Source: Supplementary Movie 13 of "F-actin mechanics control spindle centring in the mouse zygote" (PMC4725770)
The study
The authors fertilise mouse oocytes in vitro and film the one-cell embryos live to ask how the chromosomes and spindle are positioned for the first division, which takes place without true centrosomes. They test the parts played by actin, myosin, microtubules and the mechanical properties of the cell cortex and cytoplasm.

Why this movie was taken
It is part of the basic description of untreated embryos, in the section on cortical mechanics. It shows one control embryo from before the first mitosis and through it. The single panel is a greyscale transmitted-light image with no fluorescent marker visible. Each frame is one Z-plane; frames are 1 h apart, 5 frames in all. No clock is printed, and no structures are labelled in the frames. Embryos were cultured and imaged at 37 °C. Scale bar 10 µm.

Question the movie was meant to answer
What does the overall shape of the embryo do before and during the first mitosis, if it changes at all?

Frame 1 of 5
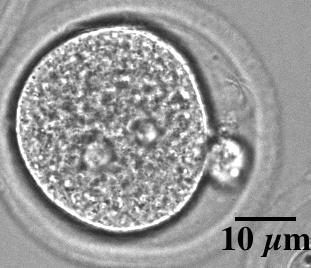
This is a fertilised mouse egg, a single large cell inside its glycoprotein coat, the zona pellucida. A polar body, the small cell discarded in meiosis, sits against it in the widened perivitelline space. Contrast comes from refraction, so yolk-poor cytoplasm packed with organelles looks granular, while actin, myosin and microtubules are unseen. From other work, maternal and paternal genomes occupy separate pronuclei that move toward the cell centre during interphase [PMC7864974]. Their envelopes then break down, and many acentriolar microtubule-organising centres help build two bipolar spindles, one around each genome, which then align [PMC8563290]. With no true centrosomes and a very large cell, cortical tension and cytoplasmic mechanics could help to centre and orient them. Cell shape is the visible readout of those forces, and the movie asks whether it changes before and through mitosis.

The embryo is still in interphase: two separate round bodies lie near the middle, one in the polar-body half and one slightly beyond the cell centre. They span only about 13% and 9% of the cell's width, too small for late pronuclei, so they are most likely nucleolus precursor bodies inside pronuclei whose borders do not show. There is no furrow. The cortex is smooth but not round: its long axis exceeds the short one by about 8%, and it is flattened on the side next to the polar body. This asymmetry is the baseline. Whether it reflects cortical tension, or contact with the polar body and zona, one plane cannot say.

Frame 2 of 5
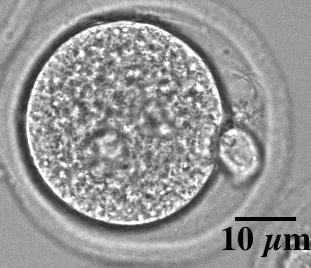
The embryo rounds up while the two genomes still appear separate: its long axis now exceeds the short one by about 5%, down from 8% an hour ago. The cortex on the polar-body side, flatter before, now bulges more, except for a dent where the polar body presses on it; leave that contact out and the rest of the outline is within about 3% of a circle. The long axis is almost unchanged while the short axis is longer, so the cell shows no loss of volume. A probable cause is higher actomyosin tension in the cortex ahead of mitosis, as other cells begin to round in prophase [PMC7423972]. However, mouse zygotes also pass through distorted and rounder shapes during interphase [PMC8713988], and a tilt of the embryo could contribute.

The two internal bodies keep almost the same places relative to the cortex, so no clear further centring is visible. The body nearer the polar body has lost its crisp edge while the other keeps most of its own. Nucleolus precursor bodies starting to disperse before envelope breakdown would look like this, but so would a small focus change; the polar body's appearance has altered too.

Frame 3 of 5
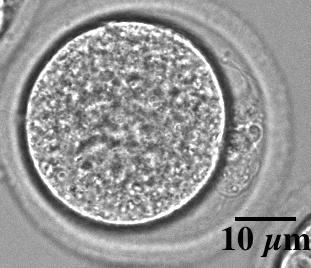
The embryo has probably entered mitosis: the two bodies marking the separate genomes are gone from this plane, and granular cytoplasm fills their place. Loss of the last large nucleolus is the usual transmitted-light sign of pronuclear envelope breakdown in mouse zygotes [PMC8713988], and it happened here within the hour, though a focus shift could hide the bodies too. Faint curved streaks remain near the centre, but they cannot be identified as spindle or chromosomes, and no furrow has formed.

The cell is a little rounder, its two axes differing by about 3% compared with 5% an hour ago. Nearly all of that change lies where the polar body had dented the cortex, which now curves smoothly outward; the rest of the outline was already this round. Loss of local contact therefore explains much of this step, though a tense actomyosin cortex could help to hold the shape. A near-sphere would give acentrosomal spindles little shape cue for orientation. The compact polar body is no longer in this plane. A flat, granular mass lies along the zona instead, and some granular material was already visible beside the polar body before, so this may be an older polar-body remnant, with the compact one rotated out of view or collapsed.

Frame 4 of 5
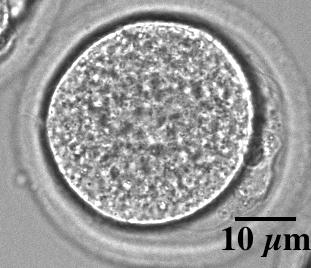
The embryo is slightly longer again, with no furrow, about an hour after the separate genomes disappeared from this plane. Their continued absence supports envelope breakdown over a focus shift, so the cell is probably in mitosis, though the stage cannot be read. A slightly smoother central patch with a few short dark marks could be the spindle region, since spindles exclude organelles, but without a DNA or tubulin marker this is a guess. The curved streaks seen earlier are gone.

The cortex has stopped rounding: its axes now differ by about 6%, twice the value an hour ago, because the outline is flatter beside the lower part of the granular mass and on the opposite side. The slight long axis of the previous hour already leaned within about 20° of this one. Early anaphase stretching is possible, but elongation at division normally leads to a furrow within minutes [PMC8713988], so one hourly frame would catch it only by chance. A slower mitotic shape change, local contact or tilt could each produce the same outline. The cell and zona shifted together, so the cell did not migrate. The material beside the zona is more irregular and now includes a dark round object against the cortex, perhaps the compact polar body out of focus, so degeneration cannot be concluded.

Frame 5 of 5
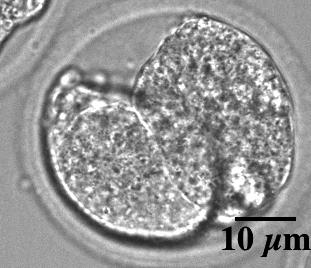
The embryo has divided: within the hour its single cell became two blastomeres, meeting along a boundary that joins two opposite clefts. Late anaphase and furrowing fell between frames, so this plane shows only the result. An actomyosin ring presumably drew the cortex inward, and the fine boundary suggests ingression is complete or nearly so, though it fades midway and abscission cannot be judged; in mouse embryos a cytoplasmic link outlasts the two-cell shape by about 15 h [PMC8843819]. No daughter nuclei are recognisable.

The elongation an hour ago lay within about 10° of this division axis. So did the line joining the two nucleolus precursor bodies in interphase, so the new boundary runs between the places the two genomes had occupied. Whether apposed pronuclei set the first cleavage plane of the mouse egg is debated [PMC11741683], and rotation could make either match accidental. A compact bright granular mass beside one cleft may be the polar body back in view. The blastomeres look unequal and irregular, with small blebs or fragments near the other cleft; tilt, overlap and one plane prevent any volume comparison.

Overall, the embryo rounded before and into probable mitosis, stretched slightly, then cleaved. The rounding fits rising cortical tension, but shape alone cannot prove it.

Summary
The mouse zygote must place two parental genomes and then acentrosomal spindles inside one very large cell. From other work, cytoplasmic actin and microtubules move the contents, while cortical actomyosin tension sets the cell's shape and mechanical boundary. None of these is labelled here, so shape and granularity are the only evidence.

At 0 h the embryo was in interphase, with two probable nucleolus precursor bodies, one for each pronucleus, and a mild elongation, flattened toward the polar body. By 1 h both bodies remained but the cell was clearly rounder. At 2 h they had gone from this plane, probably through envelope breakdown, and the cortex was at its roundest. At 3 h there was still no furrow, but the cell had lengthened slightly along an oblique axis. By 4 h two blastomeres had formed along roughly that axis, so late anaphase and furrowing fell within that last hour. Meanwhile the compact polar body left the plane and a flat granular mass was seen in its place; rotation or collapse could explain this. Rising cortical tension would explain the rounding, but the movie does not measure it.

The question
The embryo becomes rounder as it approaches mitosis, is roundest soon after probable mitotic entry, lengthens slightly, and then cleaves. Its long axis exceeds its short one by roughly 8% in frame 1, 5% in frame 2, 3% in frame 3 and 6% in frame 4; frame 5 shows two cells. Another control embryo of the study, with labelled chromosomes, behaves alike: about 12% with pronuclei intact, 4% in the next frame with condensed chromosomes, and 2% just before anaphase.

The movie answers partly. The direction of change is clear, but it is small and comes from one embryo in one plane, so tilt or loss of polar-body contact could contribute. Contact accounts for most of the change from frame 2 to frame 3, but not for that from frame 1 to frame 2. Mitotic entry is inferred, and hourly sampling misses furrowing. I rely on ratios because the scale bar implies a cell of about 33 µm, whereas other control embryos of the study measure about 70 µm.

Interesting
First, most of the rounding happens while the nucleolus precursor bodies are still visible (frames 1–2). Cortical stiffening may start before envelope breakdown, although mouse zygotes also change shape and round up again in interphase [PMC8713988]. Confidence is moderate to low; 3D imaging with membrane and histone markers, plus micropipette aspiration at timed stages, would test it, including after myosin inhibition.

Second, the division axis lies within about 10° both of the line that joined the two nucleolus precursor bodies and of the frame 4 elongation, and a probable polar body lies beside a cleft. Pronuclear arrangement, cell shape or the polar-body site may bias the cleavage plane, which is debated for the mouse [PMC11741683], or the match may be chance after rotation. Confidence is low; 3D imaging every few minutes, with the pronuclei and polar body labelled, would separate these.

Third, the blastomeres look unequal and irregular, with bleb-like bodies near the other cleft. The labelled control also shows lobes and small bodies around its new blastomeres, so this may be common just after cleavage in these cultures; cortical instability at cytokinesis, fragmentation, culture stress or simply the plane remain possible. The irregular outline is clear, but unequal volume is uncertain; membrane-labelled volumes, myosin imaging and continued culture would test it.

